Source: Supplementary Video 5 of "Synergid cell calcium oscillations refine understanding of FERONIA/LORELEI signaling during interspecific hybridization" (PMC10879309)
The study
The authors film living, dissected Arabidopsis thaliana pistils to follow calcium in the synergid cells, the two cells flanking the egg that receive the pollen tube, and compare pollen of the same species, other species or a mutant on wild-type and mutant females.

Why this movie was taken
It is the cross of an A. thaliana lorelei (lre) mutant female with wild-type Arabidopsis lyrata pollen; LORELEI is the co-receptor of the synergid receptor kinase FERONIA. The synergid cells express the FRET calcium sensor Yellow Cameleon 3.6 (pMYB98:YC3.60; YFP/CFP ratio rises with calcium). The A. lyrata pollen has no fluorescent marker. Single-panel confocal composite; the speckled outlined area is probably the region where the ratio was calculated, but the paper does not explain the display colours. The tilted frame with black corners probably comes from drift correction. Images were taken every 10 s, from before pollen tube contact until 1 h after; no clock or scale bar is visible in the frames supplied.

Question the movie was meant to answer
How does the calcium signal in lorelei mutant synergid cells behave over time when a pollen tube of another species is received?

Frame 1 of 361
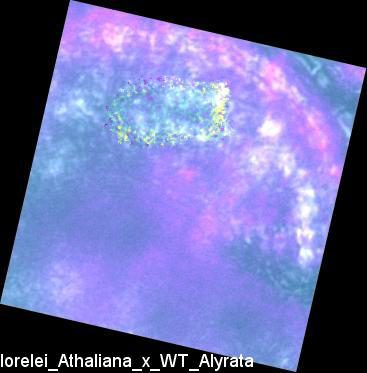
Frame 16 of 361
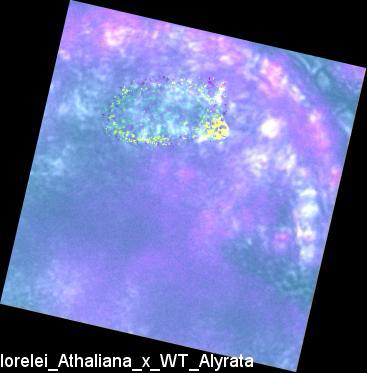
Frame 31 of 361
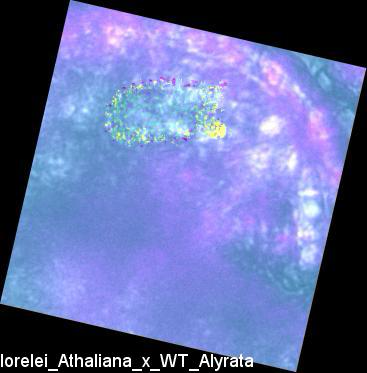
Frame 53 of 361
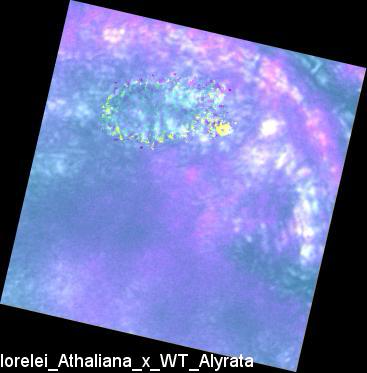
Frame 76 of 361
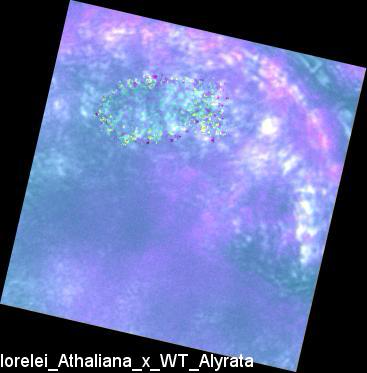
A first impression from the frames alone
The synergid sensor domain lengthens almost continuously for an hour, mostly away from the micropylar pole, instead of collapsing. The domain grows by roughly a third. The rounded end shifts outward in small increments before the optical-plane change (frames 1-141), and again from about frame 206 to 350. The presumed micropylar end advances only slightly. Late on, the rounded end also sags toward the indented flank, so the pair looks bent. Bleaching alone should shrink a thresholded sensor domain, so growth despite a falling ratio is notable. From other work, proper reception ends in synergid degeneration, whereas A. lyrata tubes and tubes in lre ovules often overgrow. A hidden tube stretching or displacing the cells is therefore plausible (inference). Vacuole swelling, focal drift, overlap with a neighbouring cell or an adaptive mask could also explain it.

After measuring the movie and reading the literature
Synergid pair's sensor area lengthens in one movie
In one ovule (the only movie of this cross) the glowing area of the two pollen-tube-receiving cells becomes about a third longer in an hour, nearly half of it in jumps when the focus shifts and the rest mainly as a slow later stretch, and it does not do so in the three other mutant movies measured; the cause is untested.

The decisive tests (raw two-channel z-stacks, a labelled tube, a membrane marker, unpollinated lorelei ovules) cannot be run on these files, and the one available test of recurrence came out negative. What follows describes one ovule.

The two synergid cells receive the pollen tube. In lorelei mutants, and with Arabidopsis lyrata tubes, reception often fails and the tube keeps growing. The first reader noticed that the calcium-sensor area in the lorelei x A. lyrata movie becomes longer instead of collapsing.

The lengthening is in the pixels. The extent rises from 127 to 175 pixels and the area by 41%, at every threshold tried. A synthetic stretch was recovered, and changing overlay contrast moved the length far less than the observed change. The rounded end moves 35 pixels outward; the micropylar end moves 13, of which roughly 5-9 is shared by nearby tissue.

It is not almost continuous. Two abrupt shifts of the whole tissue image, at frames 46-52 and 140-146, bring 10 and 12 pixels; these look like refocusing. Before frame 141 the length otherwise stays flat or falls, and it is flat again in frames 151-201. Sustained lengthening, about 27 pixels, occurs from frame 209 to 353, mostly at the rounded end. Even then the background image slowly changes, so focal drift or tilt is not excluded. The lower-flank notch is real but formed mainly before frame 151 and does not deepen during the slow phase, which speaks against a single indentation driving the stretch. The late sag is not confirmed.

In the three other lorelei movies measured, with A. thaliana, O. pumila and myb-mutant pollen, the domain ends shorter, though two regrow slightly at the end. The A. lyrata crosses on wild type and feronia could not be measured.

The leading reading, at about even odds, is that the synergid pair really changes shape or slides out of register, exaggerated by focus changes. That a tube causes this is untested: it is unlabelled and was not identified. The sliding variant fits late two-lobed outlines and the usual overlay of the two cells.

The authors already used synergid deformation as the sign of tube contact in this cross and mention it as common in Videos 1-12. They do not measure it, and Fig. 3 plots only calcium. What is left as new is the size, direction and timing of one outline. It is a modest, unreplicated case of a known effect.

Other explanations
Probabilities are for the main source of the slow-phase lengthening; with the leading reading (0.5) they sum to 1.

1. Focus drift or tilt reveals more of an obliquely lying pair: 0.35. For: the two jumps at plane shifts and continuing background change. Against: steady growth in 209-353 with no jump at 170 or 275. Not excluded.

2. Mask threshold or display scaling: 0.05. Against: anisotropic growth, scaling control. The macro and raw channels were not available.

3. Whole-tissue drift or stretch: 0.05. It can explain most of the micropylar-end advance, not the rounded end's.

4. Cell swelling: 0.05. Against: width hardly changes in the slow phase. Volume not measurable.

Variant inside the leading reading: the two overlaid synergids slide out of register (about 0.2 of the 0.5). For: the paper says the pair is usually overlaid; late outlines look like two offset lobes. The two cells cannot be told apart here.

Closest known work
Nearest: PMC10879309 (source, opened): synergid deformation used as contact marker in this cross and called common in these movies. Left as new: only the size, direction and time course of one lengthening outline, in one ovule.
PMC4792959 (opened, passages): A. lyrata tubes in A. thaliana keep growing inside the embryo sac, phenocopying lre; scored by aniline-blue staining; no synergid shape in the passages read.
PMC4412406 (opened, passages): in fer-like mutants the tube enters the receptive synergid and keeps growing; lre-1/LRE 28% of ovules; no synergid lengthening in the passages read.
PMC3836714 (opened, passages): myb triple-mutant tubes overgrow in the embryo sac; no lengthening in the passages read.
PMC8622735 (opened, passages): review; synergid penetration and tube coiling within the synergid in fer; no lengthening in the passages read.
The live-imaging studies cited by the source (Ngo 2014, Denninger 2014) did not come up in the searches and were not read.

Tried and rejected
Phase correlation on tiles gave zero shift almost everywhere, implausible given visible movement and probably locked to compression or rotation patterns (inference); not used. Static speckle map was blocky, replaced by temporal speckle. The low-noise 'core' position fluctuated with focus; no claim rests on it. Outlining failed for the two weak-overlay A. lyrata movies. The tube was not identified in averaged frames. The first stretch control failed on a coding error and was repeated. Rejected from the first reader: gradual growth of total length before frame 141, and the late sag.

